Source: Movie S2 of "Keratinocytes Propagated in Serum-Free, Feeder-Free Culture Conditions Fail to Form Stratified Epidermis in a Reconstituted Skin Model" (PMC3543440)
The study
The authors compare how primary human neonatal epidermal keratinocytes, derived and kept in serum-free, feeder-free medium, behave in different culture media, in flat culture and on a skin-equivalent model.

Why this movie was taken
It shows the flat culture with feeder support. Early-passage keratinocytes were moved from serum-free medium (KGM-Gold) onto a layer of mitotically inactivated mouse 3T3 fibroblasts in complete FAD medium (10% fetal bovine serum, growth factors, 1.4 mM calcium). A companion movie shows keratinocytes in KGM-Gold (0.1 mM calcium) without feeders. Both human keratinocytes and mouse feeder cells are present. There are no fluorescent markers; the single greyscale panel is transmitted light and looks like phase contrast (method not stated). Imaging was about 48 h after plating, at 37°C and 5% CO2, one image every 20 min; the paper gives 6 h in total, and the file has 17 frames. No clock or scale bar is visible in the frames.

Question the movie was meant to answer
How are the keratinocytes arranged in this medium with feeders, and how do they move and contact one another over time?

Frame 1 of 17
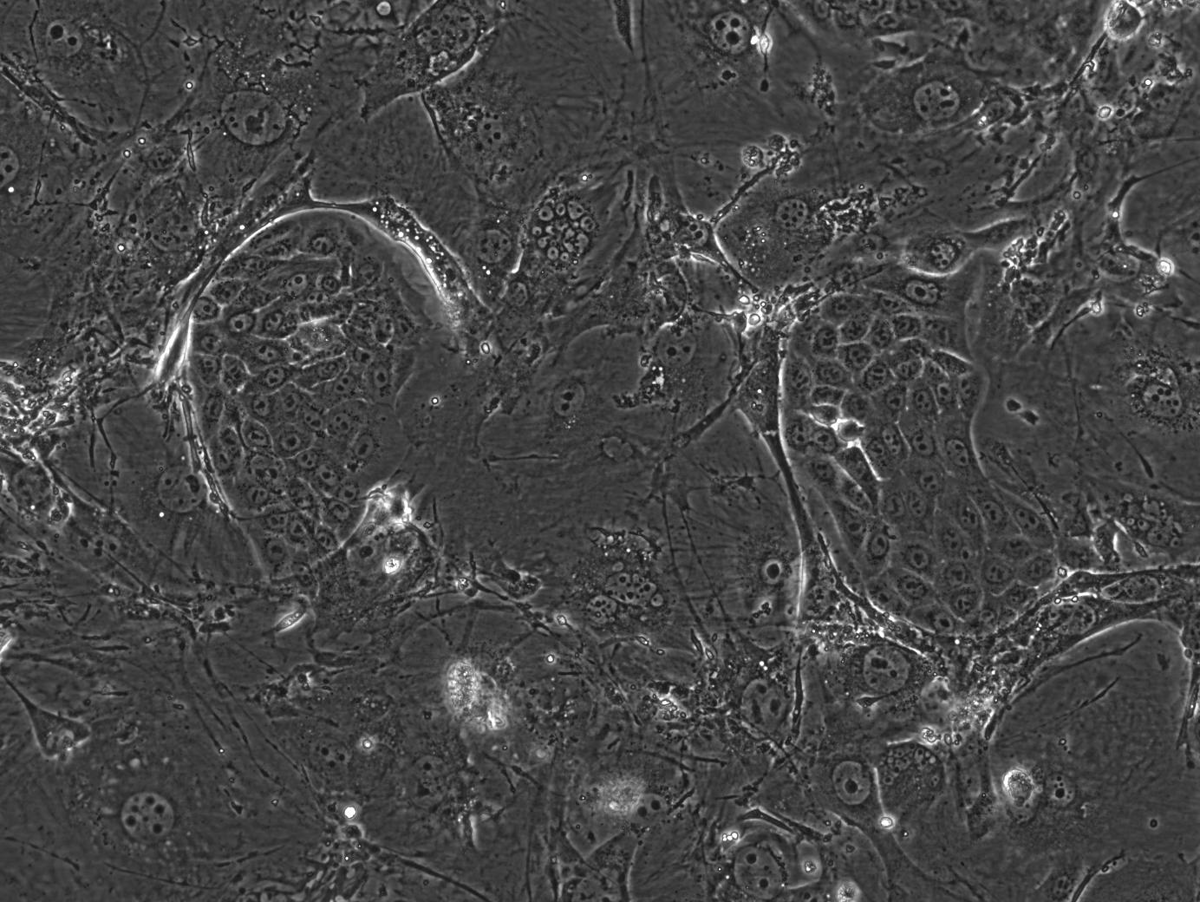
Human keratinocytes have gathered into two compact epithelial colonies within a layer of much larger mouse 3T3 feeders. I assign species by shape, since nothing is labelled. The keratinocytes are small, polygonal and closely apposed, each with a clear nucleus and nucleoli. The feeders are spread very thin, with huge nuclei, and one holds a cluster of many nuclear fragments or micronuclei, as expected of cells that keep growing or fail mitosis after their division is blocked.

In other work, feeders supply matrix and growth factors without competing by proliferation, and millimolar calcium lets E-cadherin engage between neighbours, coupling their actin belts and supporting desmosome assembly. At 0.1 mM calcium these junctions are weak and keratinocytes tend to move individually. The movie therefore probes whether cells here stay with their neighbours and move as a group, although medium, serum and feeders all differ from the companion condition.

About 48 h after plating, the colonies are already cohesive, with continuous cell borders and few gaps. Elongated, phase-bright feeder processes wrap their rims, probably because the growing epithelium has pushed feeders aside, though feeders may also confine it. A few bright, retracted or angular cells within the right colony could be rounding, loosening or lying on top; one frame cannot tell.

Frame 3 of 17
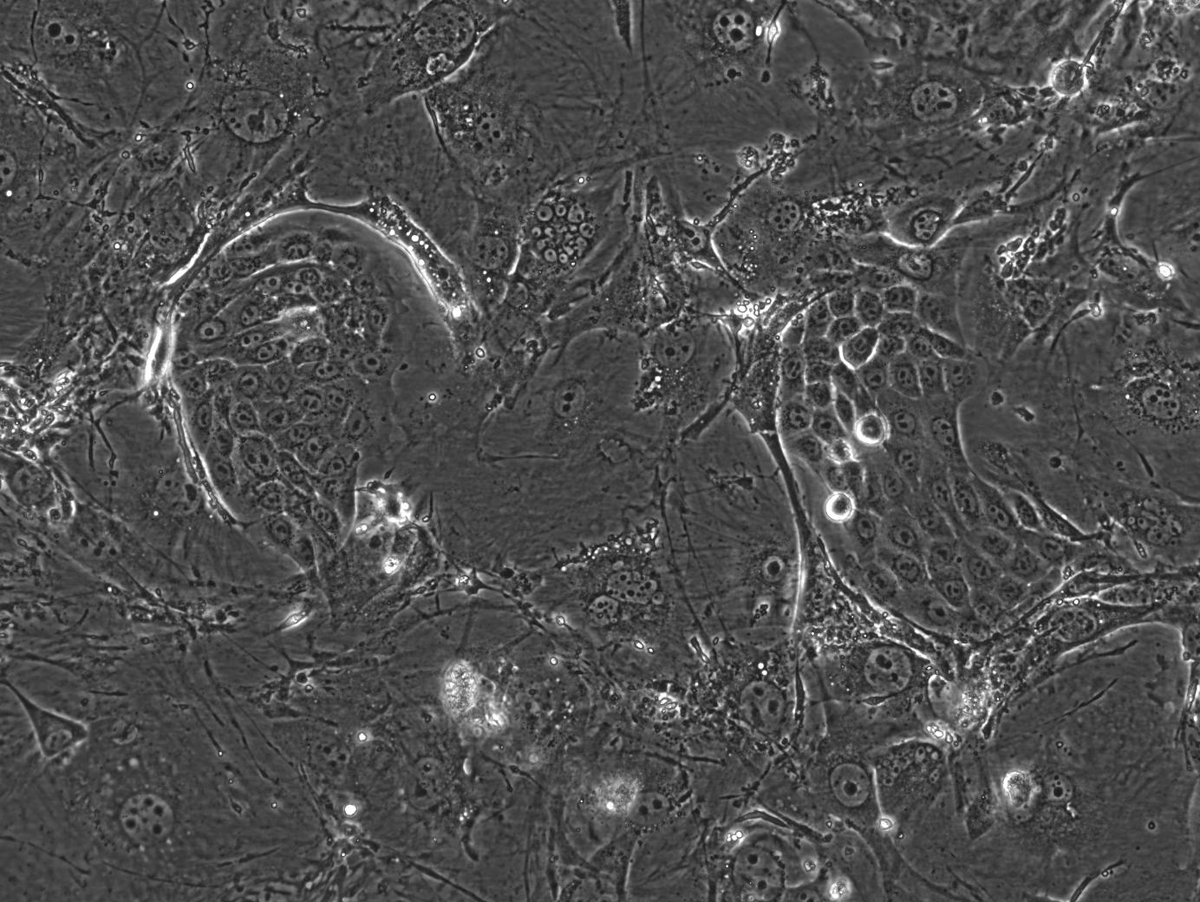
Over about 40 minutes, the keratinocytes keep their contacts while the sheets themselves move. The right colony slides as a coherent group toward its upper end, by about three-quarters of a round-cell diameter, while most surrounding feeders stay still. In the left colony the upper cells move toward the feeder-lined flank, which bulges outward, while cells along the free edge and lower end move up: a partial circulation under the feeder arch, seen in other confined epithelia.

In the right colony, the bright angular cells give way first to one smooth, round cell and then to two others. The lower round cell appears where a narrow cell had just drawn back. Where the first stood there are now a small, irregular bright cell and small dark cells beside it.

Rounding this fast is probably entry into mitosis, when a cell reduces substrate adhesion and stiffens its actomyosin cortex; the small cells could be the first one's daughters. Extrusion or death remains possible, since I see no chromosome plate or cleavage. The two round cells are too far apart to be assumed sisters.

Neighbouring cells fill the space, so no lasting gap opens inside the sheet, consistent with adhesion holding under local strain. No keratinocyte clearly leaves either colony.

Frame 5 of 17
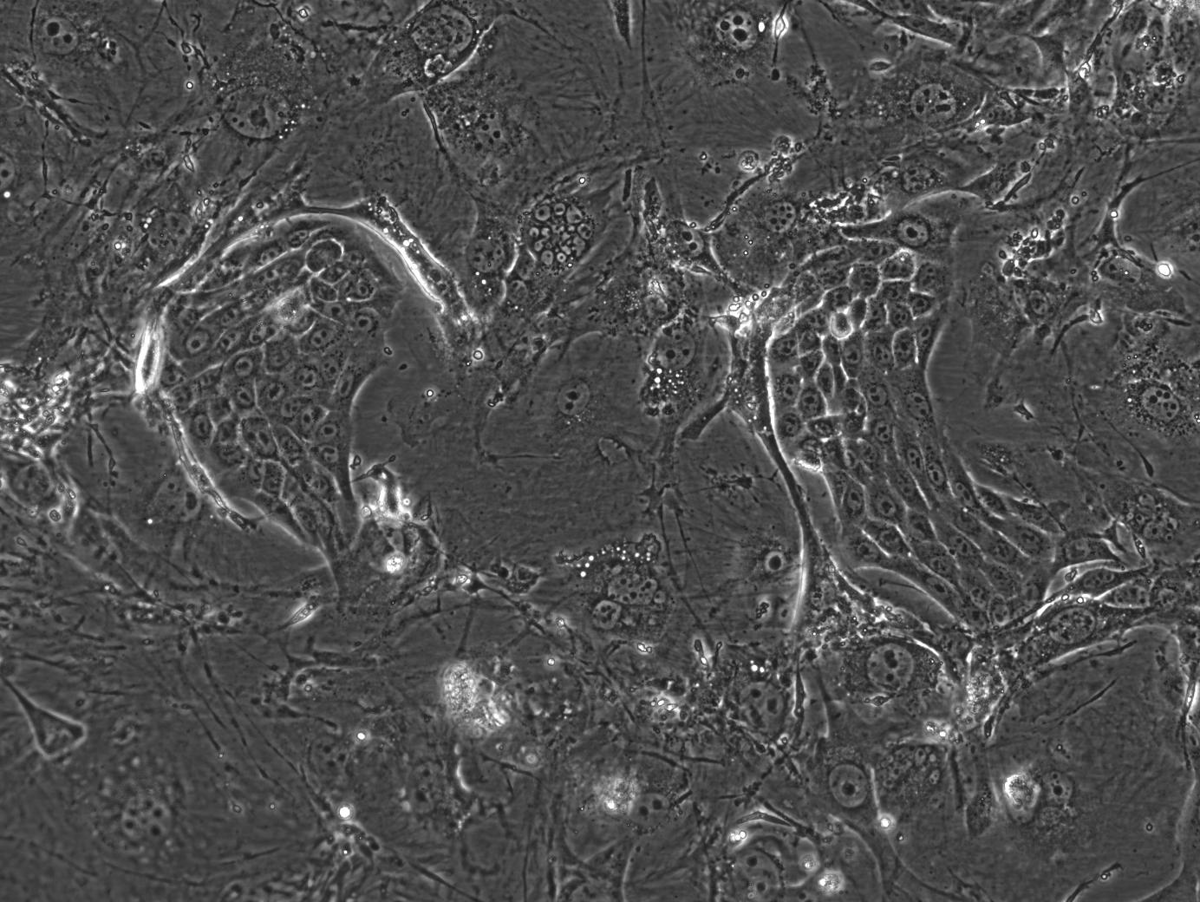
The keratinocyte colonies tighten and keep moving while single cells round up and probably divide inside them. Both round cells in the right colony lost that shape within 20 minutes, each giving way to two small, neighbouring cells: dark, angular ones for the upper, and one bright and one spindle-shaped for the lower. A further, angular cell above them rounded and within 20 minutes became a bright-rimmed cell pressed against a smooth, dark partner. Pairs of small cells, without clear nuclei and still inside the sheet, favour mitosis over death or extrusion, though I cannot resolve chromosomes or cleavage.

The right colony advances nearly another cell diameter toward its upper end, and a feeder in its path shifts away. Its free edge becomes smoothly concave, its waist narrows, and its lower cells elongate into aligned rows, pulling partly away from the feeder strand, as expected if the rear stays anchored while the body travels. Contractile tension shared through junctions, perhaps with an edge actin cable, would add to this.

The left colony still circulates under its feeder arch. Its free edge also turns concave, and its lower end draws away from the flanking strand, leaving bare substrate and a tapering tip.

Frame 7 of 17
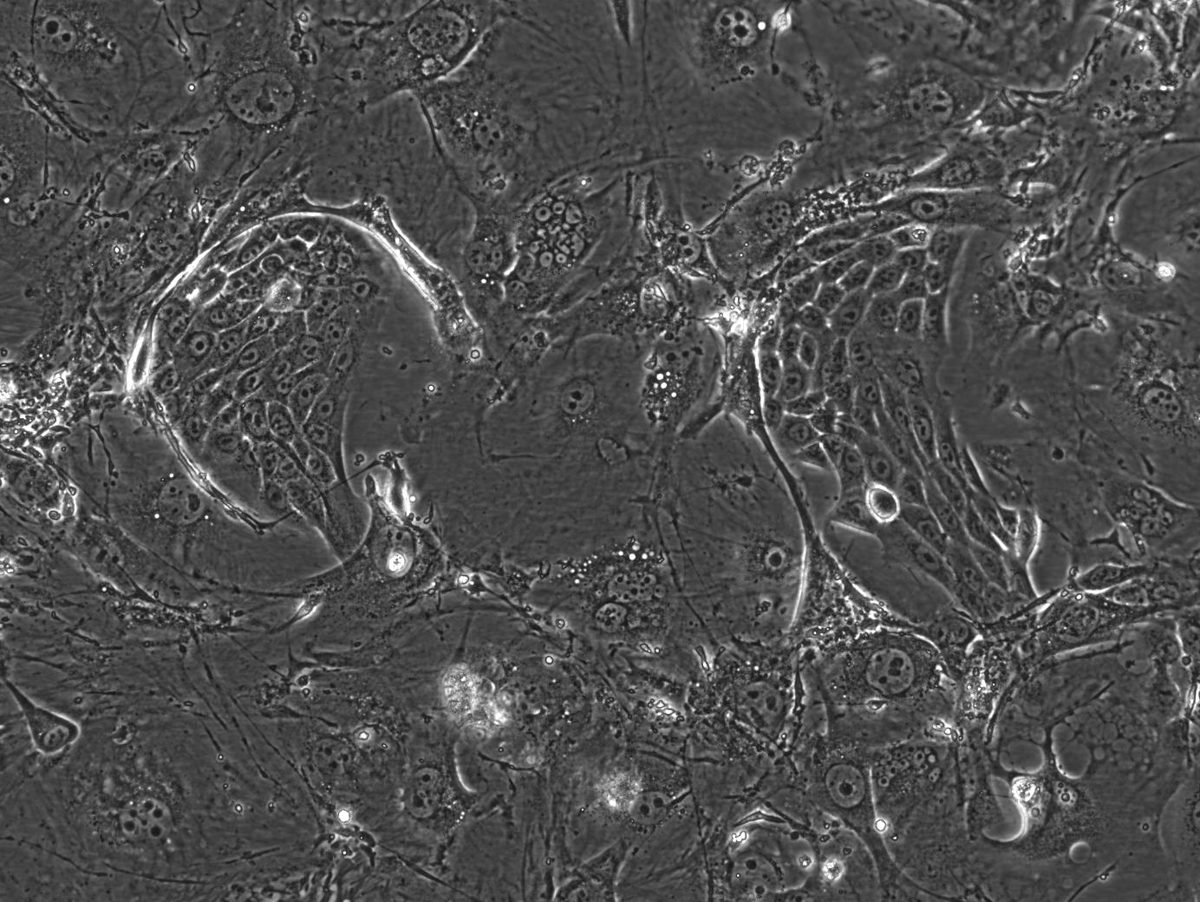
The right keratinocyte colony stretches because its body travels faster than its rear. The body moves almost a cell diameter toward its upper end in 40 minutes, while the tail end, held at the feeders, covers roughly half that. Along the feeder-lined flank the lower cells withdraw further, opening gaps with smooth, inward-curving edges. At the opposite lower corner, cells that had touched the feeders retract, leaving bright, pointed tips. The rows between become longer and thinner but stay joined, as expected if cell-cell junctions carry actomyosin tension along the tail.

The bright-rimmed cell and its dark partner flatten into two small, adjacent cells in the sheet, which supports division there. A different, polygonal cell beside the gap became a smooth, refractile oval within 20 minutes. It could be entering mitosis or losing adhesion.

The left colony's circulation dies down: cells along its free edge slide upward at first, then nearly stop, while its flank bulges outward only a little more. It reorganises within its feeder arch rather than travelling. Away from the colonies, one feeder abruptly forms a bright crescent beside clear rounded spaces, perhaps retracting or dying.

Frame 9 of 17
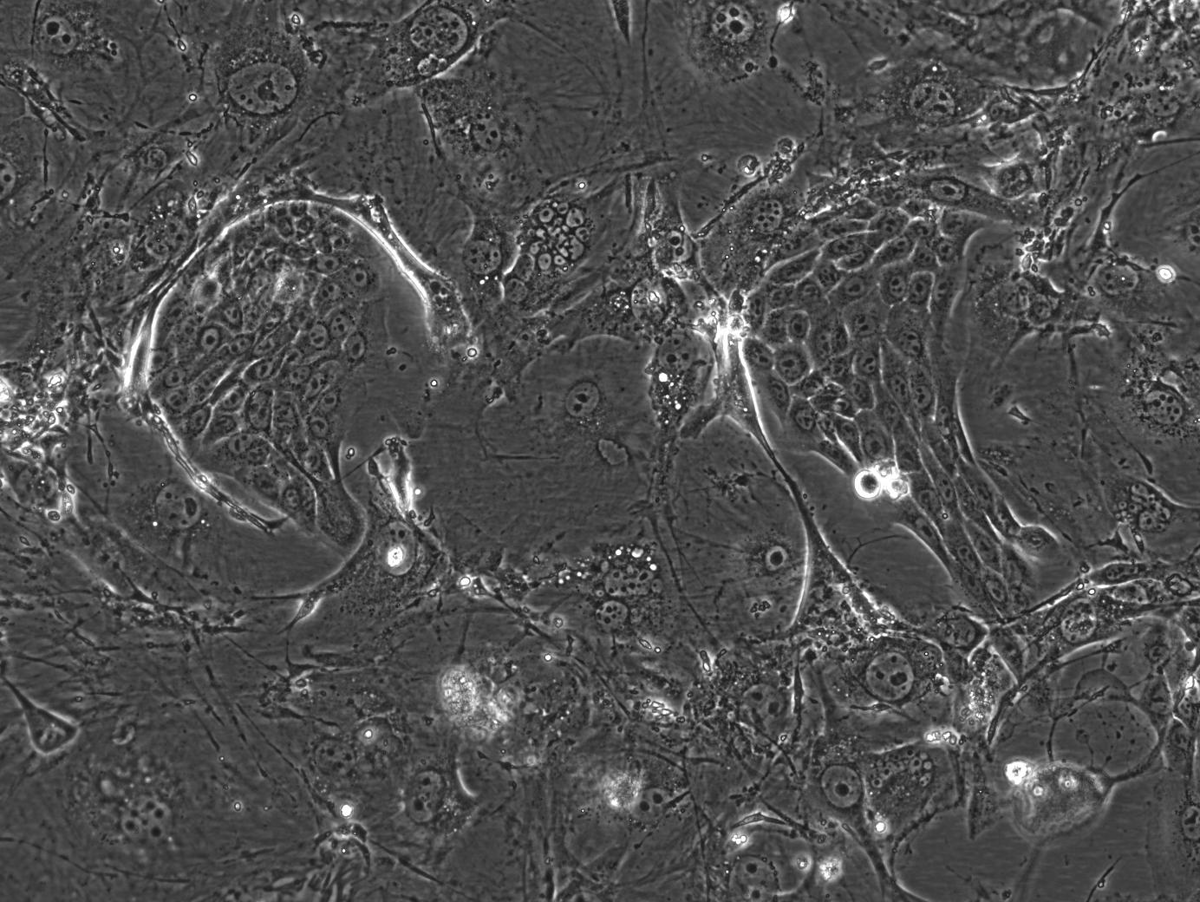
A second keratinocyte rounds up beside the first at the gap, and one of the two has probably begun to divide. Within 20 minutes the refractile oval was joined by an equally large round cell, just where a flat neighbour had been. Each is about as big as the earlier single round cells, so they are probably two mitotic neighbours rather than daughters. By now one is still smooth and round, while the other has broken into two irregular, blebbing lobes, as expected when the cortex contracts and loosens during cytokinesis. Death of the lobed cell remains possible, since I cannot see chromosomes.

Around the pair, the right colony's body keeps moving toward its upper end and its feeder-side attachment keeps failing. The gap along its flank lengthens and the slower tail thins into fewer aligned rows, yet these cells stay joined to the broader upper sheet. The bright tips at the lower corner give way to a smooth, bulging cell, probably as stretched adhesions released. In the left colony, a cell near the feeder rim rounded briefly and then dimmed.

The distant feeder that formed a crescent drew itself into a thick, granular mass and bared the substrate beside it, supporting retraction; death is still possible.

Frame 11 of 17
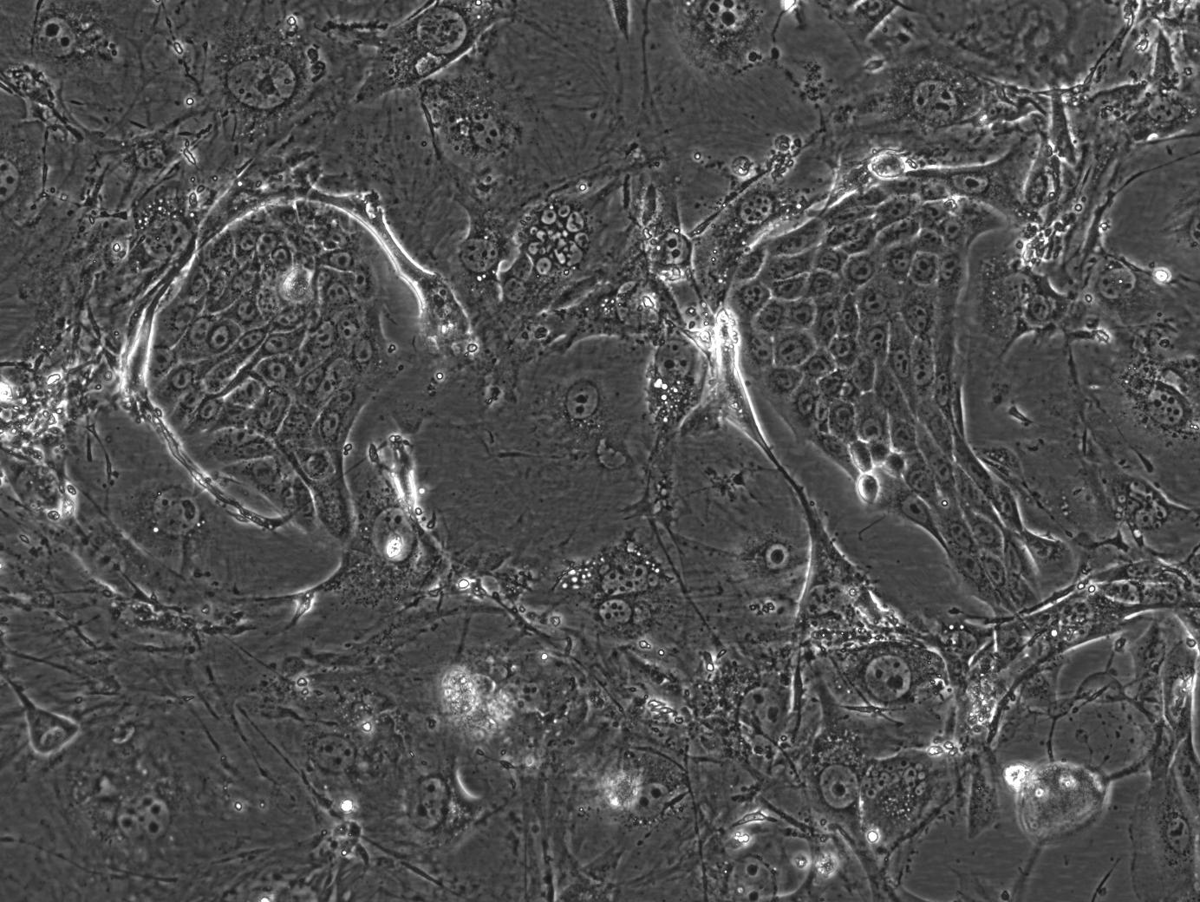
Two neighbouring keratinocytes complete division within the right colony's feeder-side edge. The smooth round cell splits into two touching round cells, while its lobed neighbour resolves into two smaller, darker ones. All four then dim and become angular where they abut the sheet, as daughters do when the mitotic cortex relaxes and they regain adhesion; only the outermost stays refractile. The colony is therefore growing as well as rearranging, with daughters still in contact with the sheet.

The sheet moves about half a cell diameter more toward its upper end and its tail cells remain joined, while the bulging cell at the lower corner flattens back toward the feeders, so detachment there was partly reversible.

Above the colony, directly ahead of the advancing sheet, a granular, spread feeder contracts into a refractile oval body with taut processes along the epithelial rim. The epithelium may be displacing it, or it may be contracting by itself. The distant feeder compacts further, leaving thin strands across bare substrate, consistent with retraction.

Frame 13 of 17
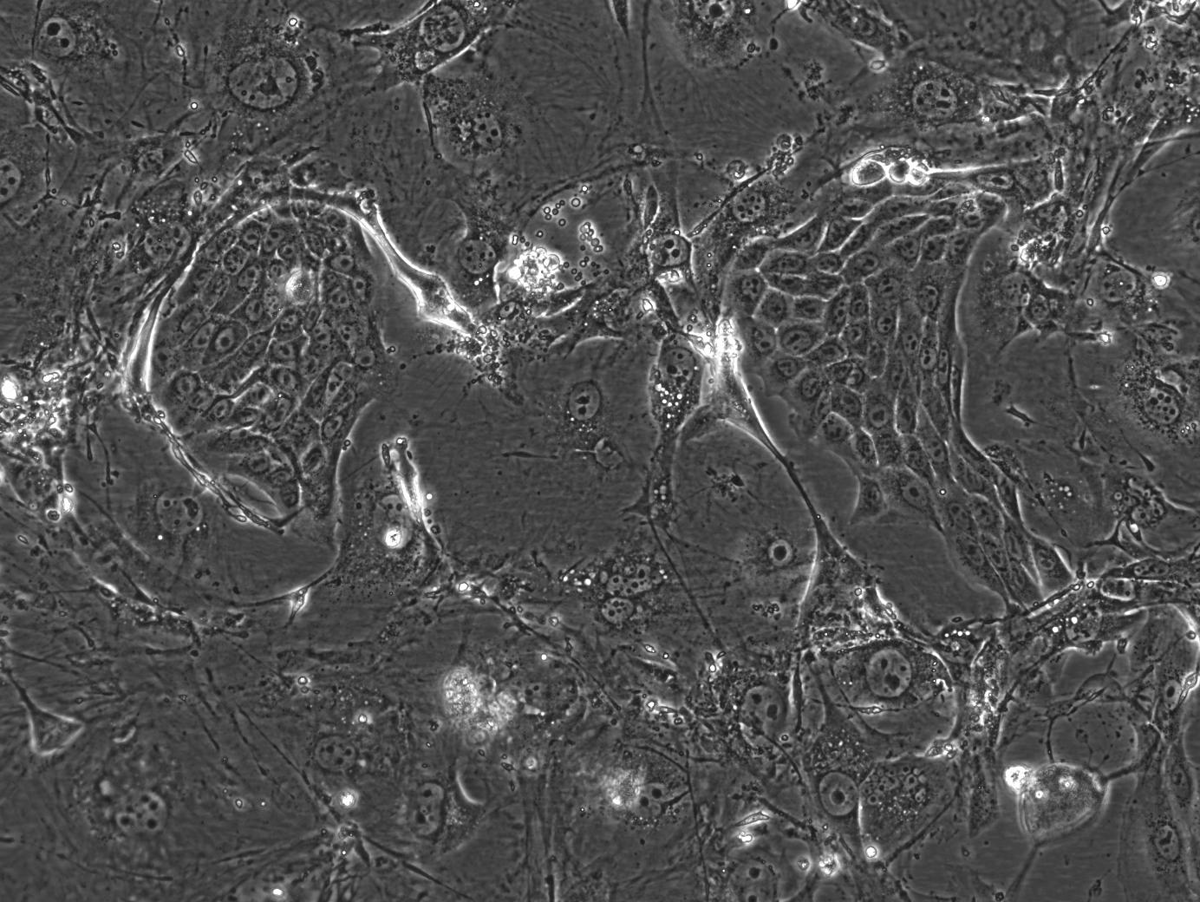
The daughter keratinocytes rejoin the right colony's sheet. The four small cells at the feeder-side edge lost their refractile look within 20 minutes and are now flat, in contact with their neighbours. That supports mitosis over death for the group. The outermost cell spreads a broad, fan-shaped foot into the gap, and thin, pale lamellae reach from the flank above it toward the feeder strand. Probably Rac-driven actin protrusion is testing the bared substrate, although the gap stays open. The tail cells remain joined, and the sheet's advance toward its upper end slows to less than half a cell diameter in 40 minutes.

The feeder with many micronuclei, between the colonies, has probably died. Its nuclear fragments became indistinct, then within 20 minutes it collapsed into a bright granular mass, shedding small spheres onto bared substrate. Apoptosis after failed mitosis is plausible, but I cannot distinguish it from other lysis.

The contracted feeder above the right colony breaks into rounded lobes, suggesting blebbing, though late division is possible. The free end of the feeder strand beside the left colony is drawn out straight toward the collapsed cell, away from the colony's upper flank, so feeder confinement is changing there too.

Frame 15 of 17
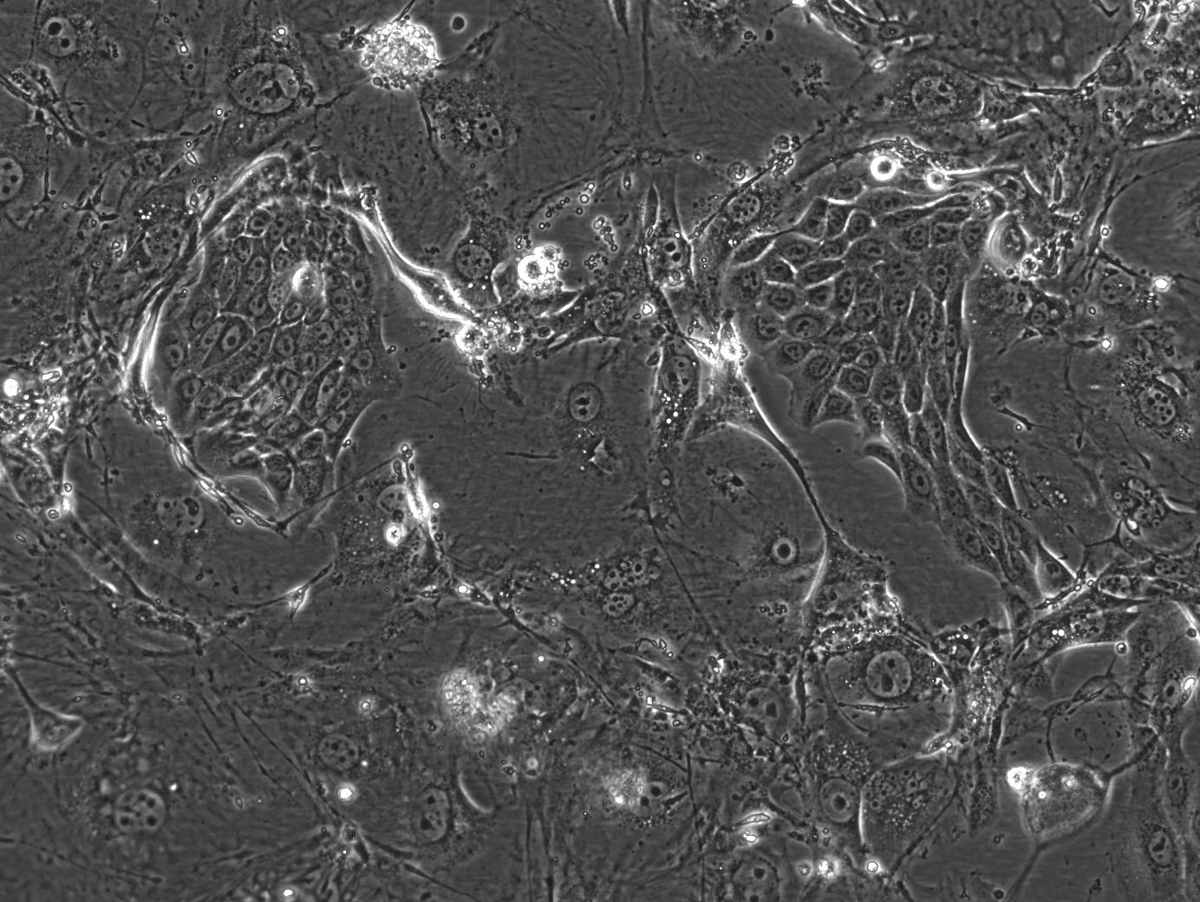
Keratinocytes at the right colony's feeder-side edge probe the gap without securing it. The outermost cell's broad foot collapsed within 20 minutes into a narrow profile, and the cell then extended a new pointed sheet in another direction while the neighbour above it spread one too. Both have smooth, inward-curving margins, suggesting that Rac-driven protrusion alternates with actomyosin pulling. The gap persists and is wider in places, as the sheet's body moves about half a cell diameter further toward its upper end and the tail lags. Sheet and tail still hold together, so neighbour contacts outlast these footholds.

The left colony loses its lower foothold: the thin lamella tying its tip to the feeders below lets go, and the tip shortens into the colony.

The feeder layer keeps deteriorating. Beyond the left colony, a spread feeder collapsed within 20 minutes into a granular mass, much as the micronucleated cell did. The lobed feeder above the right colony became two unequal refractile spheres, favouring fragmentation over division. Just outside that colony's upper free corner, a spread cell drew up into a smooth oval that still shows a nucleus, so it is probably contracting rather than in mitosis. Part of the feeder strand capping the left colony lifts away, loosening its confinement.

